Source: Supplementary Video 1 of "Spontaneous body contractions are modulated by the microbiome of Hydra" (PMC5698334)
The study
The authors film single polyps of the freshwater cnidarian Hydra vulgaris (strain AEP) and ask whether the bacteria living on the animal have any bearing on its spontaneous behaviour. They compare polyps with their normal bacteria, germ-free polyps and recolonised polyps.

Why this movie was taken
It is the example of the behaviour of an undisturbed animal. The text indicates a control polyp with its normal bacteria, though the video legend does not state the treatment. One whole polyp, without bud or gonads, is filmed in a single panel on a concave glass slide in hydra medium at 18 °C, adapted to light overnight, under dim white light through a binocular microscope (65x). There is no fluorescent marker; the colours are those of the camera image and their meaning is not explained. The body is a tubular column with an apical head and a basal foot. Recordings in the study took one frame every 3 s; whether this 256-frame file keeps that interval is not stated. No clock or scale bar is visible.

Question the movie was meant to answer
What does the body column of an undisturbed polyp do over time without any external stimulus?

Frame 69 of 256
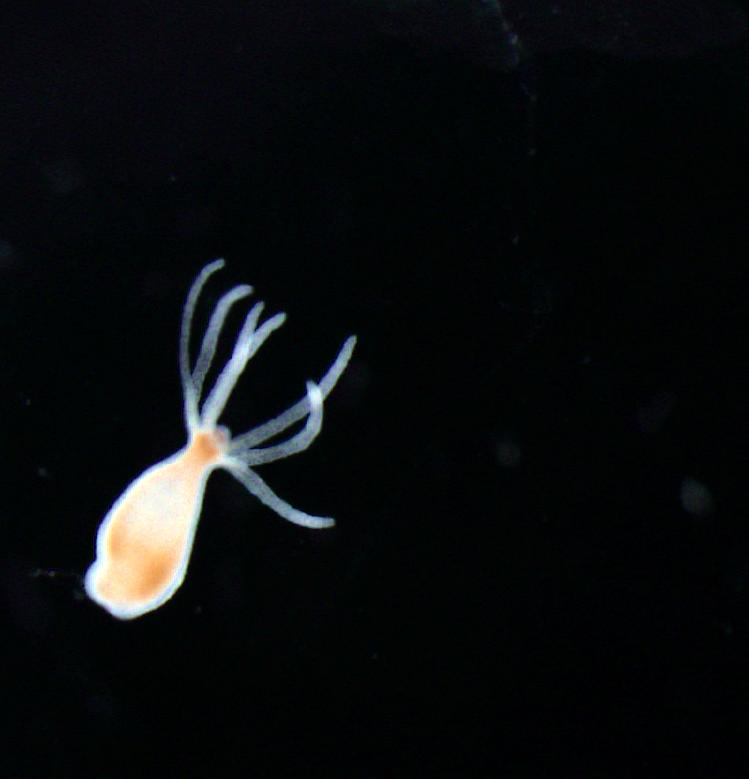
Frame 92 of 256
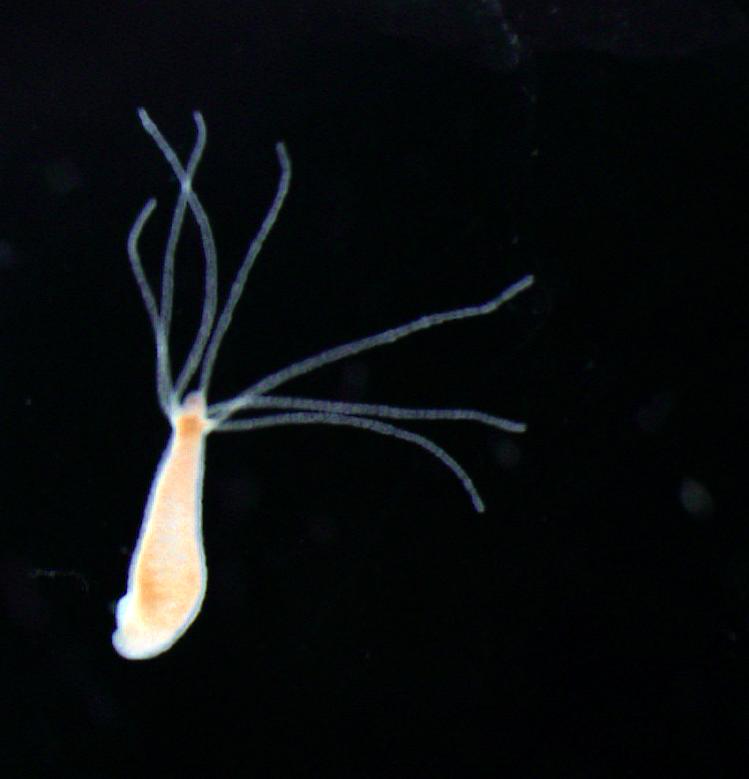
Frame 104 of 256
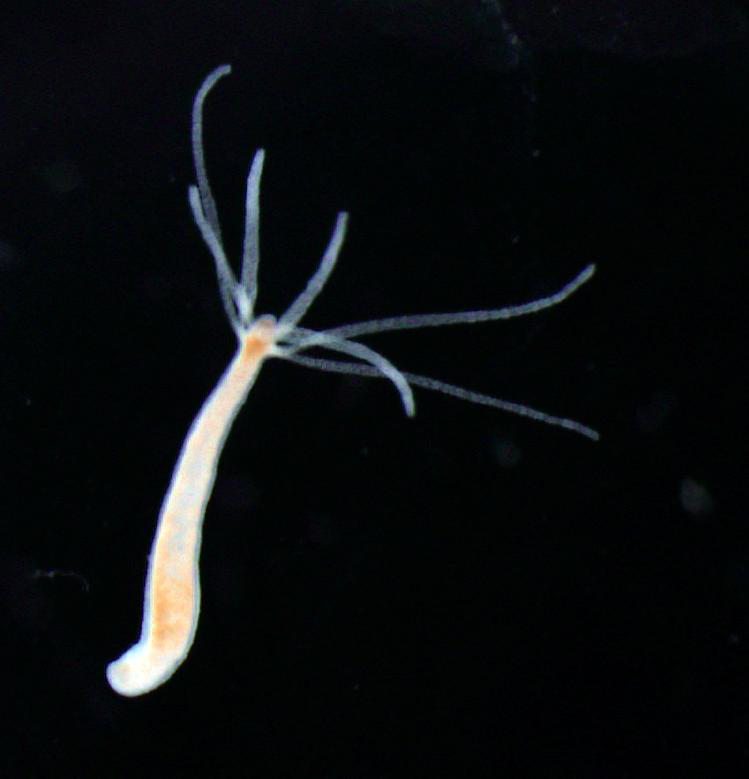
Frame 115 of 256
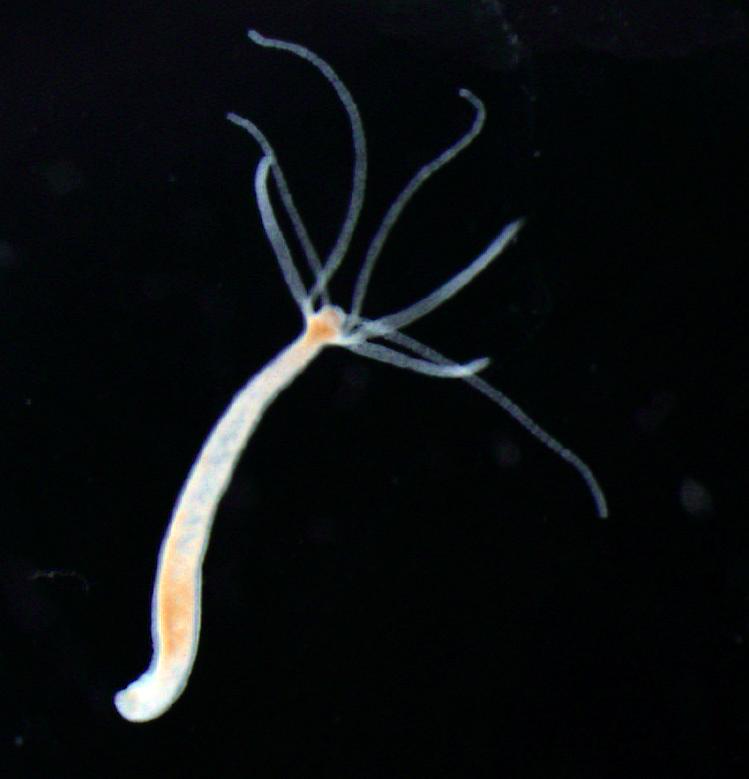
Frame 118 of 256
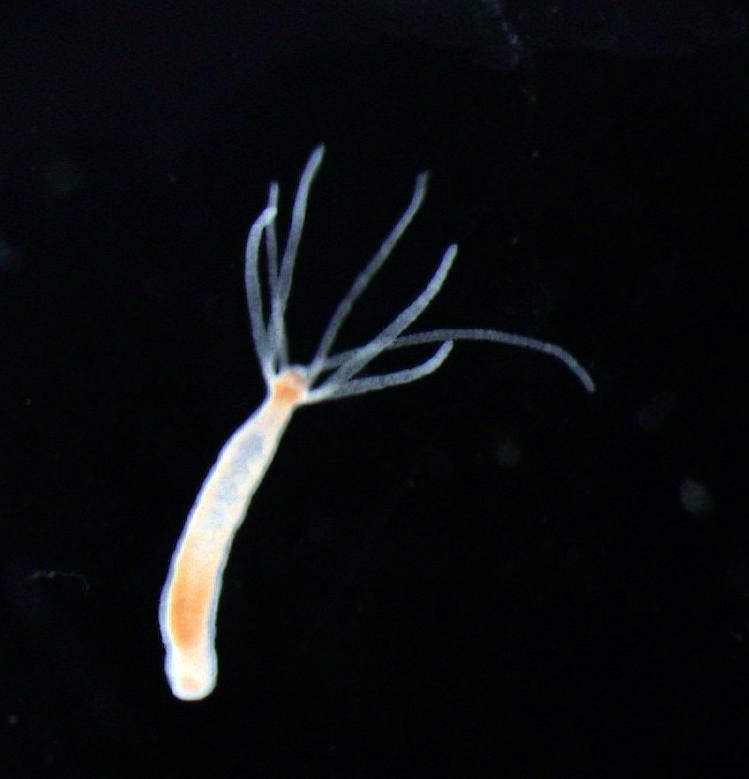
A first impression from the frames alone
The apparent regularity depends on whether the weak pull counts as the onset. The column shortens by about 20% and partly or almost fully re-lengthens shortly before the second and fifth collapses. My notes dated the second collapse from the strong pull (about frame 64) but the fifth from the weak pull (about frame 226). Counting only strong pulls gives onsets near 6, 64, 115, 166 and 232, with intervals of about 58, 51, 51 and 66 frames. Counting first pulls gives 6, 52, 115, 166 and 226, with intervals of about 46, 63, 51 and 60. Either way the spacing is less even than the stated 51 to 60. The weak pulls could be aborted bursts, a first step of the same burst, or output of a second weaker oscillator.

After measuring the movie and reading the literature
Small false-start pulls precede two Hydra contractions
Before two of its five full contractions this one Hydra shortened by about a fifth, stretched out again for roughly 9 to 21 seconds and only then collapsed; the authors' own plot of the recording shows these dips but counts only the full collapses, so their counts do not depend on them.

The cause of the weak pulls could not be tested: there is no electrical or calcium record, one polyp, and two events. What follows separates what is seen from what is inferred.

A resting Hydra periodically shortens into a ball by a contraction burst. In this movie 2 of 5 collapses are preceded by a smaller pull from which the animal recovers. The pulls are real: 440 to 339 px at frames 52-56, back to 427 px by 63; and 505 to 402 px at 225-229, back to 440 px by 232. Noise is 2-5 px, and the raw frames and chord length agree. The other three collapses show no re-lengthening, and no such dip occurs within the four filmed elongations. At 3 s per frame (Video 2 caption) the delays from weak to strong onset are 33 and 21 s.

The claim about rhythm is partly right. Strong-pull onsets give 58, 52, 51, 66 frames, first-pull onsets 47, 63, 51, 59. Which intervals are short or long changes, but the spread is 12 against 13%, which four intervals cannot separate. Only counting each pull as its own contraction breaks the regularity (60%). The film starts four frames before the first onset, so a weak pull before it may be missing.

The best reading, at about 65%, is that the weak pull is the first step of the burst. Both run straight into a collapse. An opening pull of 101-108 px separates clearly in contractions 2, 4 and 5. Against this, contraction 3 separates only under some thresholds, and contraction 1 does not fit (185 px in four frames). A single pulse that happens to precede a burst remains quite possible. In the first weak pull the foot zone shortened proportionally more than the column, so a foot contribution is open, but neither pull was foot-only.

The source paper does not describe these pulls in the passages read, but plots them. Video 2 analyses this same recording; its trace dips at about 56 and 229 without an arrow, and it reports five full contractions, minimum to minimum, at about 184, 147, 171 and 184 s. Full contractions were scored by eye, so the published counts for this clip do not depend on the weak pulls. That trace also dips near 43 and 158, when tentacles retract without body shortening, so automated dip counting on it would add false events.

The phenomenon is known in kind: Han et al. list initial contraction and inter-contraction elongation within bursts, and Badhiwala et al. separate single pulses from bursts. Only the two delays are new here. Deciding the cause needs length and pulse recording at 10 Hz or more, over hours, in many polyps.

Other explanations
1. Separate single pulse or aborted burst that happens to precede a burst (about 26%). For: 16.9% of spontaneous activity was single pulses in microfluidics (PMC8324302); Takaku et al. draw single contractions apart from bursts. Pull A recovers 87%, nearly complete. Against: 2 of 2 lie directly before a collapse, 0 mid-interval; but two events are weak evidence. Test needed: pulse recording over many intervals; not possible here.

2. Second, weaker oscillator (about 5%). For: foot and body motor circuits can act separately at burst onset (PMC8144215). Against: two events cannot show an oscillator. The pulls are not foot-only: in A the foot zone went 51 to 23 px and the rest 389 to 316 px; in B 47 to 40 and 439 to 368 px between 226 and 230 (crude colour landmark). In A the foot zone did shorten proportionally more (55% against 19%), which leans towards a foot contribution.

3. Tilt, foot curl or tentacles mimicking shortening (about 3%). For: the foot uncurls or moves in pull A. Against: the column visibly thickens, and kymograph bands compress along the upper column.

4. External disturbance (about 1%): not excluded by a dedicated stage-motion test; no jump was noticed in the frames.

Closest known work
Nearest: PMC5922975 Han et al. 2018 (opened). Same kind: 'initial contraction' and 'inter-contraction elongation during a contraction burst' as behaviour subtypes. Differs: no onset-rule comparison or weak-to-strong delay in the passages read. What is left as new is only the two delays (33 and 21 s, onset to onset) in this clip.

PMC5698334 (source, opened): same recording, plots the dips, counts five full contractions, does not describe the dips.
PMC8324302 Badhiwala et al. 2021 (opened): single contraction pulses versus bursts, 16.9% spontaneous singles.
PMC3882753 Takaku et al. 2014 (opened): single contractions scored apart from bursts; 7-10 contractions per hour.
PMC8144215 (opened): first spike of a burst can be foot-circuit only.
PMC10396340 (opened): a spontaneous contraction with two peak events; intervals exponential over 8 h.
PMC7452734 (opened): pulses grouped as bursts in muscle and neurons.
PMC6407280 (opened): manual contraction counts only.
All were read in passages. Passano & McCullough 1963/1964: cited, not available to open here.

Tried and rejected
A stereotyped four-frame first pull, first suggested by eye from speeds in a check, was put to a fixed step rule and holds in only 3 of 5 contractions at every threshold; it is no longer used as the main claim.
The first length trace was contaminated by tentacle bundles and replaced. Tentacle area was not used because the mask drops thick contracted tentacles. Two RoG digitisations were cropped wrongly and replaced by a check. A foot-only pull was tested and not supported.
Ranking counting rules by regularity was rejected: with four intervals a true CV of 12% gives sample CVs from 3 to 21%. Under independent exponential intervals a CV of 13% or lower has P about 0.002, but the authors chose this clip as an example, so that P says nothing about the species' rhythm.

